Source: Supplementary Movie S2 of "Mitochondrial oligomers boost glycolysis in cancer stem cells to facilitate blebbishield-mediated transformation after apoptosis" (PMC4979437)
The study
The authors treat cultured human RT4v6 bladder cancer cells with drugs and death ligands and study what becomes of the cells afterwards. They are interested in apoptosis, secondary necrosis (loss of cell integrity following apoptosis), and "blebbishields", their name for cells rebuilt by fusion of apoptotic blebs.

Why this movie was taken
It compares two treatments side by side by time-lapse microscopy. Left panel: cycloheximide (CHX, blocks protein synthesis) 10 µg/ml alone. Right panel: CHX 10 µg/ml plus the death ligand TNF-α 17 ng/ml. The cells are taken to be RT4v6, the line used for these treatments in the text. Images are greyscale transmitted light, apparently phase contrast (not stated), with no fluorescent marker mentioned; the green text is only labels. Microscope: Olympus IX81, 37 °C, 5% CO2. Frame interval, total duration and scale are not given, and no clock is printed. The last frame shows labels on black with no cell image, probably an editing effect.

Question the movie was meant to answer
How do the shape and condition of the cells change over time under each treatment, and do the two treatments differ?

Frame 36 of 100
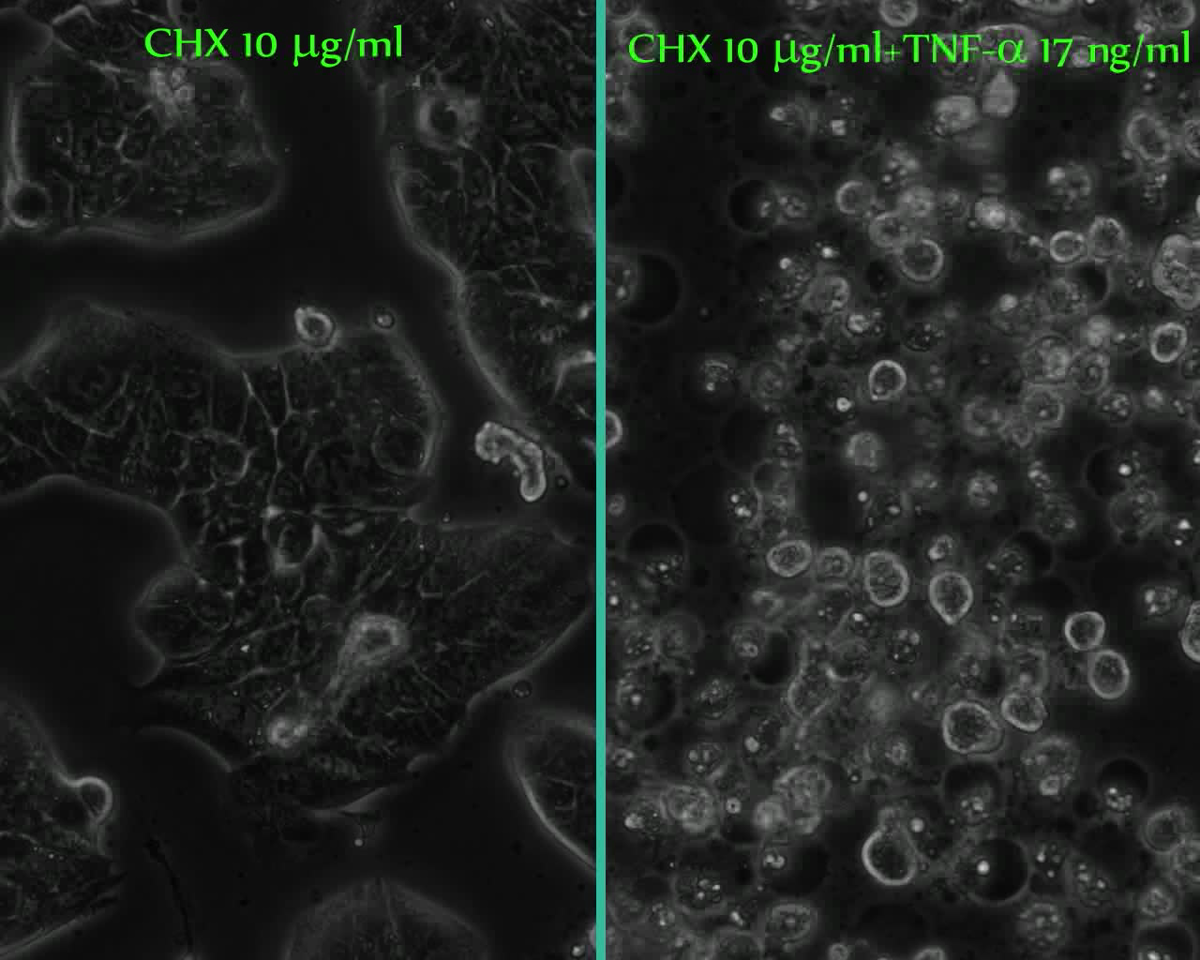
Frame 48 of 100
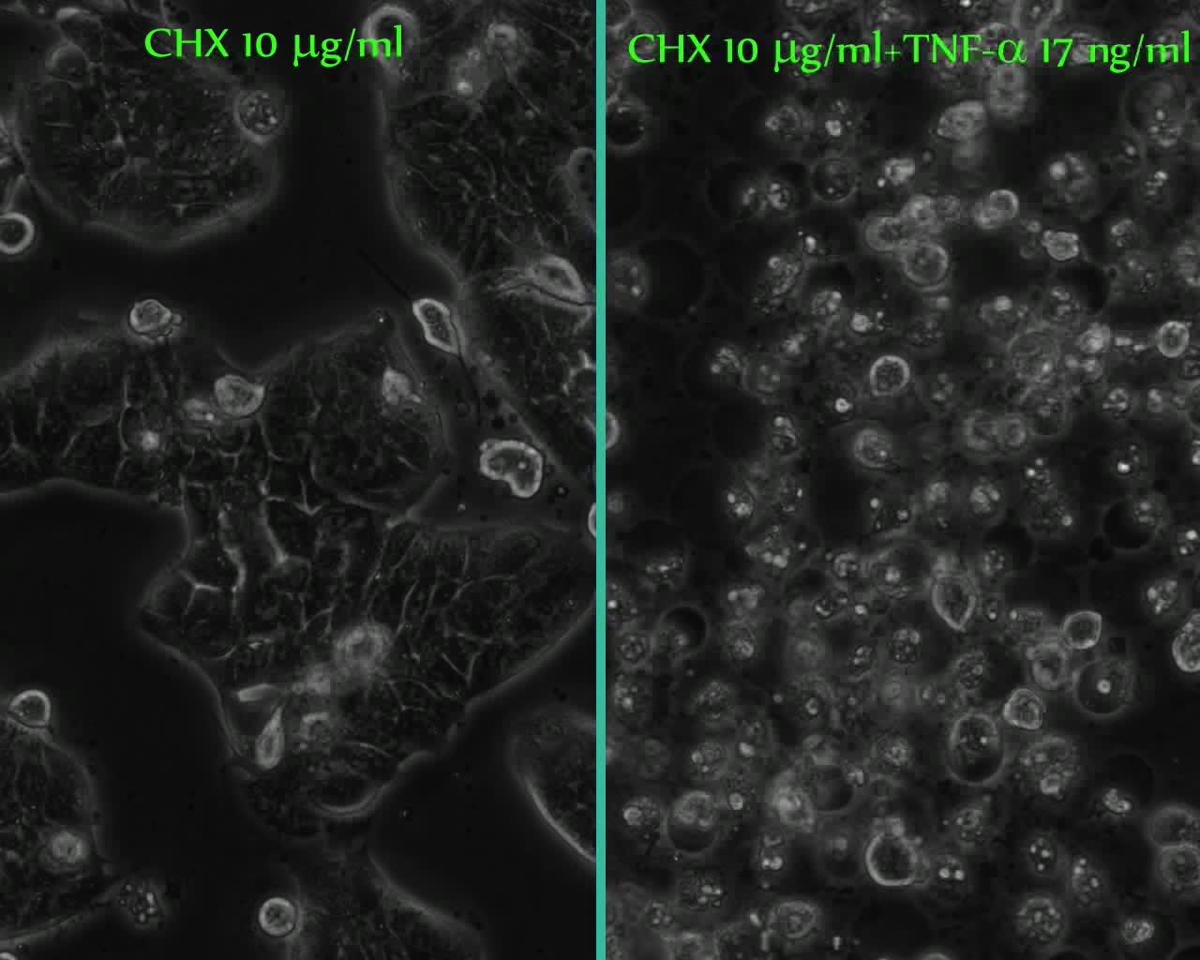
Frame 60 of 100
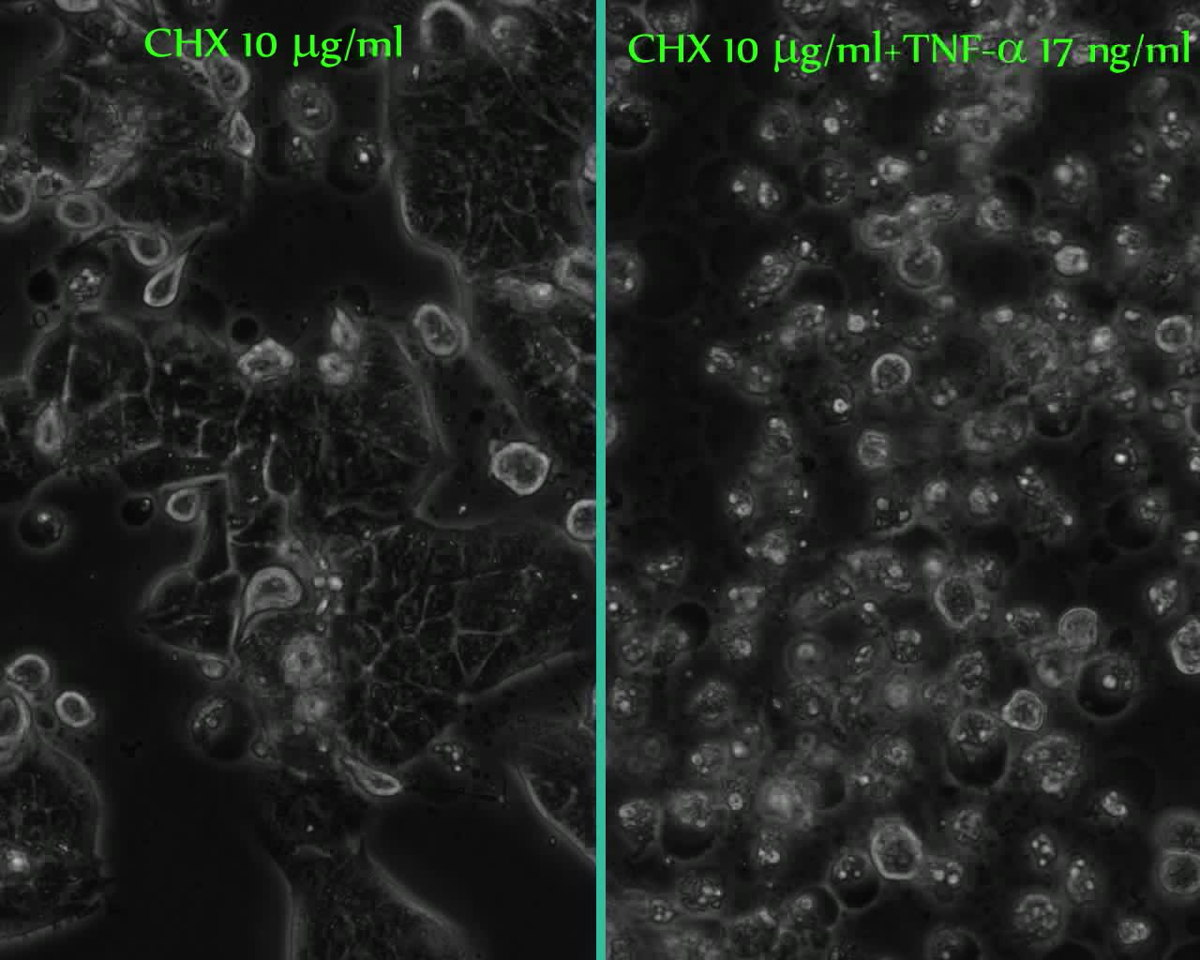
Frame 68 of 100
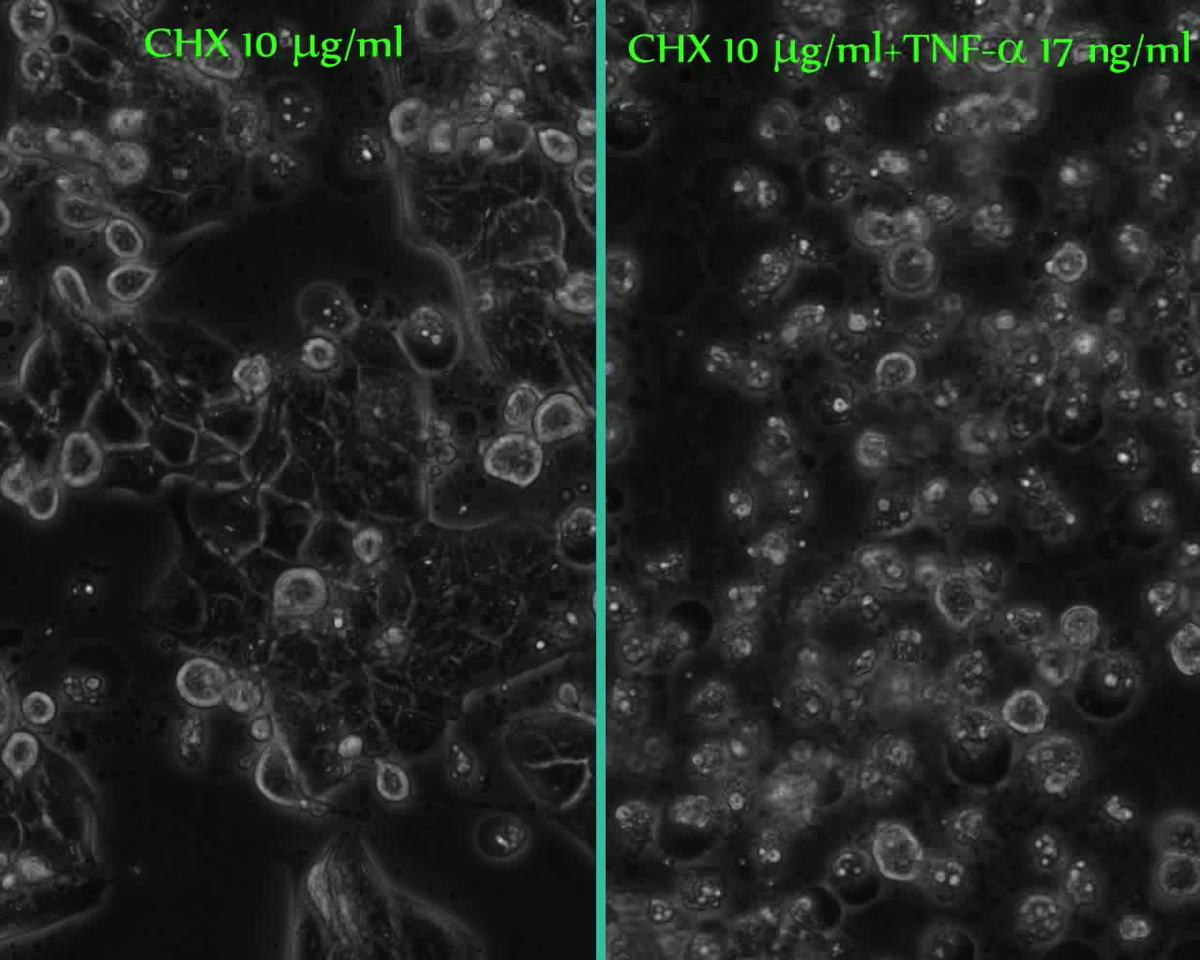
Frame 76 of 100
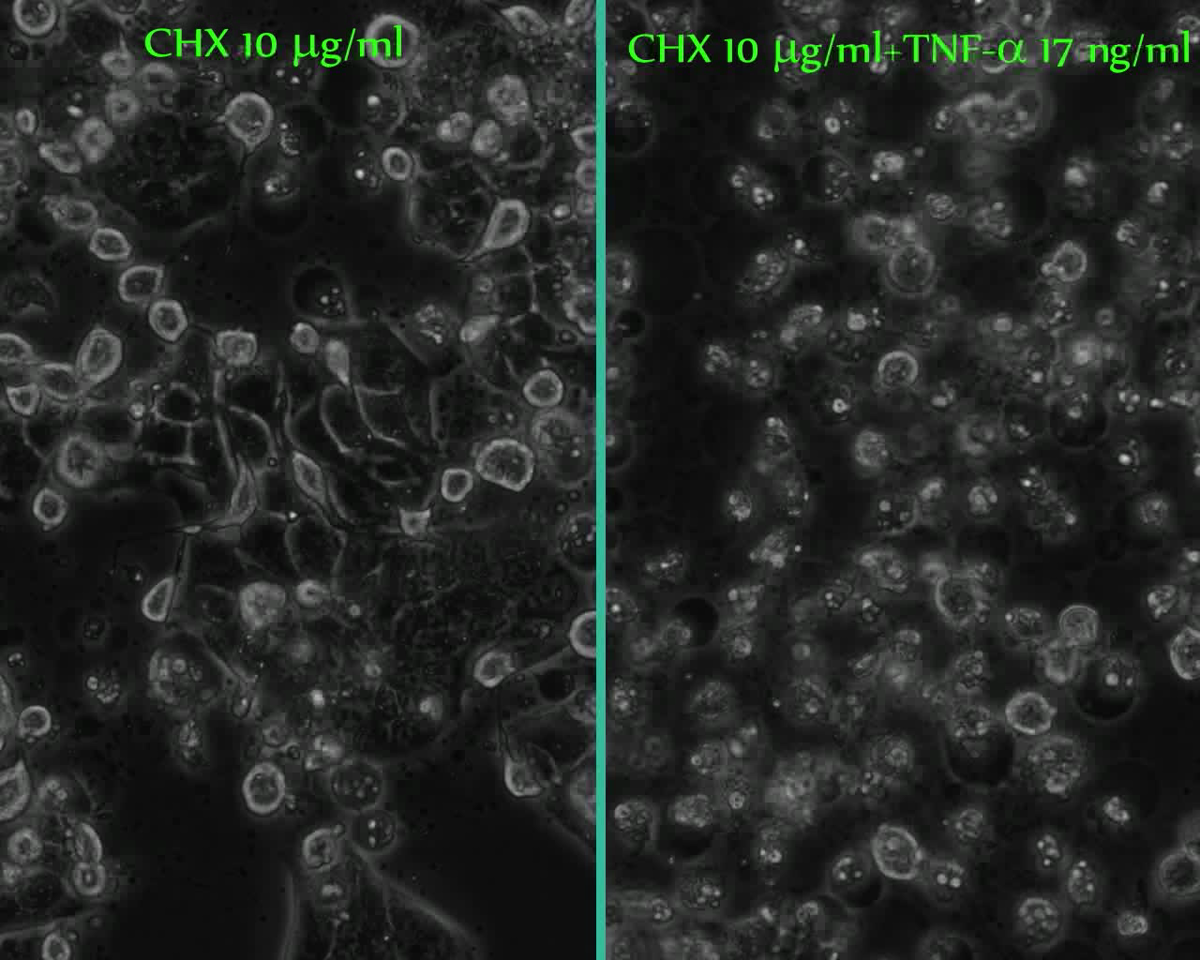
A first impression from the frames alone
A minority of bodies resists secondary necrosis after all their neighbours have failed. Seen: most rims are gone by about 48, yet a few bodies keep a bright rim at nearly fixed size and place to 96. Inference: this looks like a plateau, not the tail of one smooth decay, so there may be a second class with better ATP reserve, less pore formation or incomplete caspase activation. In other systems some cells survive partial caspase activation, and such a class would matter for the blebbishield idea. Fixed-looking dead shells are the main alternative.

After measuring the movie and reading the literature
A few dying cells keep a bright outline
After TNF plus cycloheximide most dying bladder cancer cells burst in the first half of the film, but 4 of 46 followed bodies keep a bright closed outline to the end and 4 more keep a faded or altered one; their number fits a slow tail of bursting as well as a special resistant class, and the paper's own bar chart already shows a small unburst remainder.

Whether the lasting bodies are alive cannot be told from this movie: it has no membrane or viability dye. The one kinetic test that can be run, for a plateau, came out mixed.

When TNF-alpha is added to cycloheximide, the right-hand colony rounds into bright-rimmed bodies, which then burst into dim ghosts around a bright clump. The first reader saw correctly that a few do not. Of 46 bodies followed from frame 22, half had lost the rim by frame 30, 4 kept a bright closed rim to frame 96 (including the middle and large lower bodies) and 4 more kept an altered or faded outline. Frames are not repeated before the blank end, and other bodies in the same plane burst within about two frames, so this is no focus or freezing artefact.

Is there a second class? A single exponential fails. Scored by hand, a plateau beats a one-class lognormal by 3.0 (strict) or 11.4 (lenient) AIC units. Scored automatically, with each body compared to its own starting contrast, the lognormal wins in 9 of 9 settings, and rims are still being lost after frame 60. One body bursts abruptly as late as frames 61-63. A broad spread of lysis times with a slow tail is therefore the better reading; a protected class is not excluded.

Nor are the survivors simply fixed. A and B lose almost half or more of their rim contrast and F nearly all; B's interior brightens; I extrudes lobes; E fades and partly recovers; D halves early, then is stable; C re-rounds at about frames 64-68. C, D and G6, 3 of 46, hold contrast after frame 40. None moves more than debris. ATP reserve, pores and caspase activity are untested.

The source paper holds the endpoint. Fig. 5k leaves about 2% of post-pyknotic cells without secondary necrosis after TNF-alpha + CHX at 24 h. The movie's figure is about 3% for bright rims and up to 9% for every outline, over a crude denominator. Fig. 4b shows essentially no spheres from this treatment, so any intact remainder does not visibly feed sphere formation. Figs 1, 2 and 6 do not add single-body kinetics, and the viability supplements were not available.

Staggered membrane failure after apoptosis is already described with dyes in PMC8720079. S1 cannot test repetition because lysis is incomplete when it ends. What remains new is a modest single-body view, in one field, of a remainder already plotted.

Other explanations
(1) A discrete lysis-resistant class, about 10-15%. For: hand-scored plateau; 3 of 46 stable after f40; caspase-3 inhibition raises the non-necrotic fraction in Fig. 5k. Against: 9 of 9 automatic fits; most of the 8 change; no spheres from this treatment (Fig. 4b). Its proposed causes (ATP, pores, incomplete caspase) are wholly untested.
(2) Dead shells that keep a phase edge, about 20% for the group and most plausible for F. For: F's contrast falls to 4; no motility beyond debris. Against: C and D keep dark interiors; C remodels; E's contrast partly recovers.
(3) Later entry into death: unlikely for A-D, rimmed by f22-26.
(4) Focus, drift or frozen frames: rejected (abrupt losses in the same plane).

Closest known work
Nearest: PMC4979437 (source, opened): same cells and treatment, residual non-necrotic fraction in Fig. 5k. What is left as new is only the single-body time course and the fates of 8 of 46 bodies.
PMC8720079 (opened, passages): staggered permeabilisation in anti-Fas L929 cells, with dextran retained in Sytox-negative and lost in Sytox-high cells; has dyes, other cells and trigger.
PMC5216131 (opened, passages): caspase-3-cleaved DFNA5/GSDME drives ballooning; possible mechanism, untested here.
PMC6288192, PMC12697764 (opened, passages): secondary necrosis without GSDME, so pores cannot be assumed.
PMC4876976 (opened, passages): blebbishields from TNF + Smac mimetic in RT4v6; no residual class in passages read.
PMC4461398, PMC6428895 (search abstracts only): fractional killing after TRAIL, a life/death choice rather than lysis timing. PMC6170572 (abstract only): anastasis.

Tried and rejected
First ring-detector run gave no output, replaced by a check. Fixed-threshold automatic lifetimes followed duplicates and debris; replaced by deduplicated, self-normalised contrast, whose rosters still contain some false bodies. Correlation tracking was off-centre for A. Contour areas are unreliable for lost bodies and for I. My earlier reading that two classes might win was weakened by a check. Searches for single-cell permeabilisation timing and TNF/CHX residual cells found no direct match.

